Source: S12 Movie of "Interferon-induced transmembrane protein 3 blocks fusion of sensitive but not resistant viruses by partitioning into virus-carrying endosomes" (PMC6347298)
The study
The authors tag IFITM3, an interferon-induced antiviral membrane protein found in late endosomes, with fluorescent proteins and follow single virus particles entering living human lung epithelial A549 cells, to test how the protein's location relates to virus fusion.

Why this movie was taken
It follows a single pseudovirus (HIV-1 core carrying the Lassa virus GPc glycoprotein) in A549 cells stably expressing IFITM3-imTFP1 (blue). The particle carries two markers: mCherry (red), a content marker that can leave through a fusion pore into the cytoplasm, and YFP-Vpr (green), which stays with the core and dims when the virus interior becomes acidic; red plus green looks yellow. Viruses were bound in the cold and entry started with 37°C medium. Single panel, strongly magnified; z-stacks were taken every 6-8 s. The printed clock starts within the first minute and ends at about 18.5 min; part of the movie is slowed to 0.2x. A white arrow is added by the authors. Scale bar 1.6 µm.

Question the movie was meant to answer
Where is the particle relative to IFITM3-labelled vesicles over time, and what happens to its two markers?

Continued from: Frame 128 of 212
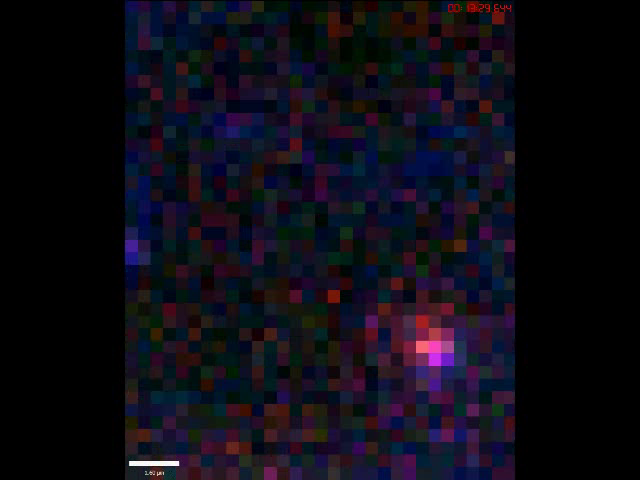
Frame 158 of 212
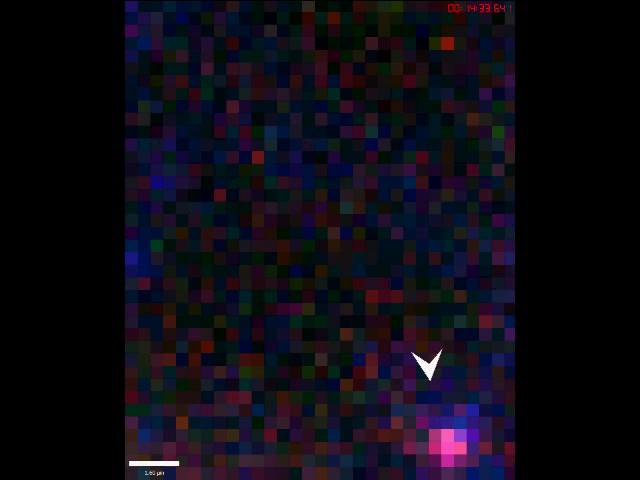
The cell carries the virus particle about 3 µm in 64 s, then brings it nearly to rest, with the IFITM3-imTFP1 compartment still attached. The carrier stepped out by about 1 and 1.2 µm and came back by 0.6 µm over the first 32 s, ran another 1.2 µm in the next 8 s, then slowed through steps of about 0.8 and 0.7 µm to almost no movement. This resembles motor-driven runs that end in detachment or tethering.

imTFP1 has now kept company with the virus for about 5 minutes. It lay ahead of the particle early in the run, then behind and to one side. Over the last 8 s its peak stays on the same side, about 0.4 to 0.6 µm from the mCherry peak, while the particle barely moves. Channel offset from motion cannot easily explain that, which keeps open a docked neighbour or patchy IFITM3 on a shared endosome.

YFP-Vpr remains weak, still consistent with an acidic interior. mCherry stays compact and bright, so no fusion pore is evident by about 14 min 34 s.

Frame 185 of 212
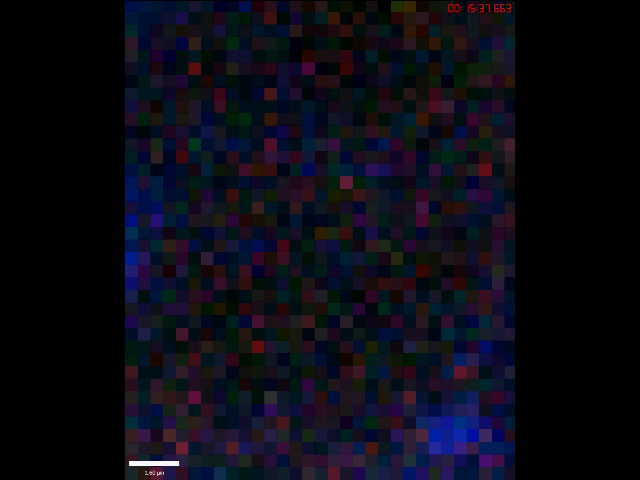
The virus has fused with the cell while still in, or docked to, an IFITM3-imTFP1 endosome. At 14 min 42 s mCherry is a compact bright spot centred on imTFP1; 8 s later it is gone and YFP-Vpr shines about three times brighter than before, less than 1 µm away. A pore wide enough for mCherry to escape into the cytosol explains this, with the core interior re-neutralised by contact with it. YFP returns to roughly 70% of its starting brightness, so most of the earlier dimming was quenching by acid and bleaching was a smaller part. The rebound also argues against focus loss or simple lysis inside an acidic endosome. IFITM3 therefore did not prevent pore opening here, as expected for Lassa GPc, although the core then lies about 0.5 µm to one side of the imTFP1 peak and a docked neighbour remains possible.

By 14 min 58 s, only 8 s later, YFP-Vpr has gone from the whole view, while the imTFP1 compartment stays near its place, dims modestly and shifts slightly by 15 min 38 s. From other work, cores shed YFP-Vpr over several minutes after fusion [PMC4625717], so loss in 8 s more probably means that the freed core left the imaged region or depth, though rapid break-up cannot be excluded.

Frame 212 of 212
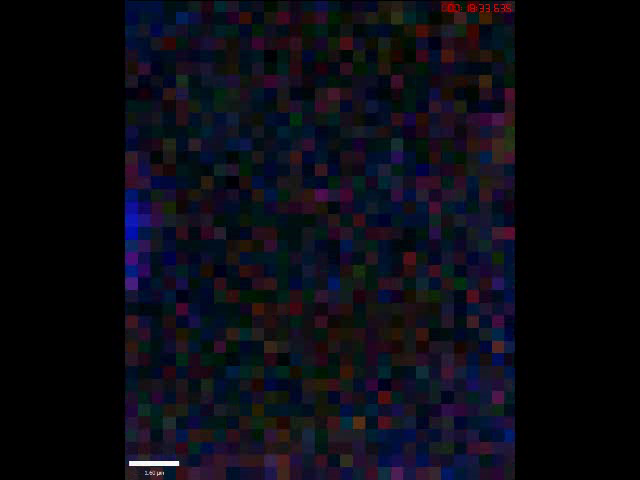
The released viral contents do not come back. From 15 min 38 s to the end at 18 min 34 s, no compact mCherry or YFP-Vpr spot reappears where the virus fused or elsewhere in view. Nearly 3 minutes without mCherry supports its dilution into the cytosol and makes a brief focus loss less likely. The evidence for a pore still rests on the earlier mCherry loss with YFP-Vpr rebound. The core's fate stays open: its sudden loss fits departure from the imaged region better than gradual shedding of Vpr, but nothing here shows where it went. A faint mixed signal at the margin late on is too weak to identify as the core.

IFITM3-imTFP1 compartments persist and keep moving. The one near the fusion site, probably the virus's former carrier or docked neighbour, moves about 1.5 µm within 16 s to the edge of the view. It, or others like it, then hovers there and moves in and out until about 18 min, and nothing is seen there from 18 min 10 s. A compartment on the opposite side brightens and dims, as vesicles moving in and out of view could do. Thus IFITM3-positive compartments outlast the fusion event, with no visible sign that it destroyed them.

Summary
The cell takes up the virus, moves it through endosomes and acidifies it. From other work, low pH lets Lassa GPc engage LAMP1, makes the viral membrane leaky to protons [PMC10406333] and drives fusion with the endosomal membrane. mCherry reports content release, and YFP-Vpr reports core position and internal pH.

At first mCherry and YFP-Vpr coincided in a bright spot. Until about 9 min, pauses and runs, including about 3.2 µm within 8 s near 7 min 30 s, suggested motor-driven endosomal transport. YFP-Vpr declined from about 3 min 15 s while mCherry stayed level, fell to about 40% by 6 min 50 s and never recovered before fusion, so the interior had probably acidified by then. IFITM3-imTFP1 vesicles came close, but these encounters did not last; a weak imTFP1 signal on the particle itself was of uncertain origin. From about 9 min 30 s, imTFP1 on the particle nearly doubled and stayed for about 5 min.

Between 14 min 42 s and about 14 min 50 s, mCherry vanished and YFP-Vpr brightened about threefold, which fits a fusion pore and re-neutralisation. YFP-Vpr was gone by 14 min 58 s. Neither marker returned by 18 min 34 s, while IFITM3 compartments persisted.

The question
The movie answers the marker question clearly and the location question partly. The virus starts apart from clear IFITM3 vesicles (frames 1 and 37), meets two without lasting attachment (frames 65 and 72), and has imTFP1 beside it from frame 90 onward, through frames 117, 128 and 158. Between frames 158 and 185, mCherry is lost as YFP-Vpr rebounds with imTFP1 still at the site. The best reading is fusion from an IFITM3-positive endosome, so IFITM3 nearby did not prevent this pore. However, the imTFP1 peak often lay 0.3 to 0.6 µm off-centre, close to what the image resolves, so a docked neighbour remains possible. One particle cannot show how often this happens or whether IFITM3 slowed it.

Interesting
1. The virus interior acidified before lasting IFITM3 association: YFP-Vpr was at about 40% some 2.5 min before imTFP1 stayed. Several IFITM3 encounters separated before one lasted. The carrier may mature through an acidic multivesicular endosome before it can join IFITM3 compartments; Lassa GPc entry depends little on Rab5 and uses multivesicular bodies [PMC3169553]. The order is fairly secure for this particle, but the cause is a guess and chance could explain it. Tracking many particles with Rab7 and multivesicular-body labels, with and without HOPS depletion, would test this.

2. About 8 min passed between strong YFP-Vpr dimming and fusion, and about 5 min between lasting IFITM3 association and fusion. This could be time needed for further acidification or LAMP1 engagement, or a delay caused by IFITM3. A long wait alone does not implicate IFITM3, because in the authors' cells without added IFITM3 one Lassa pseudovirus also stayed dimmed for more than 10 min before fusing (S10 Movie). Comparing these intervals across many particles with LAMP1 arrival, and in IFITM3-knockout cells, would help separate these.

3. YFP-Vpr disappeared within about 8 s of its rebound. In the authors' S10 Movie the core stayed visible for several minutes after fusion, and Vpr is normally shed over minutes [PMC4625717], so the core probably moved out of view or focus. The loss is clear, but its cause is not. A second capsid label and faster, wider and deeper z-stacks would show where it goes.

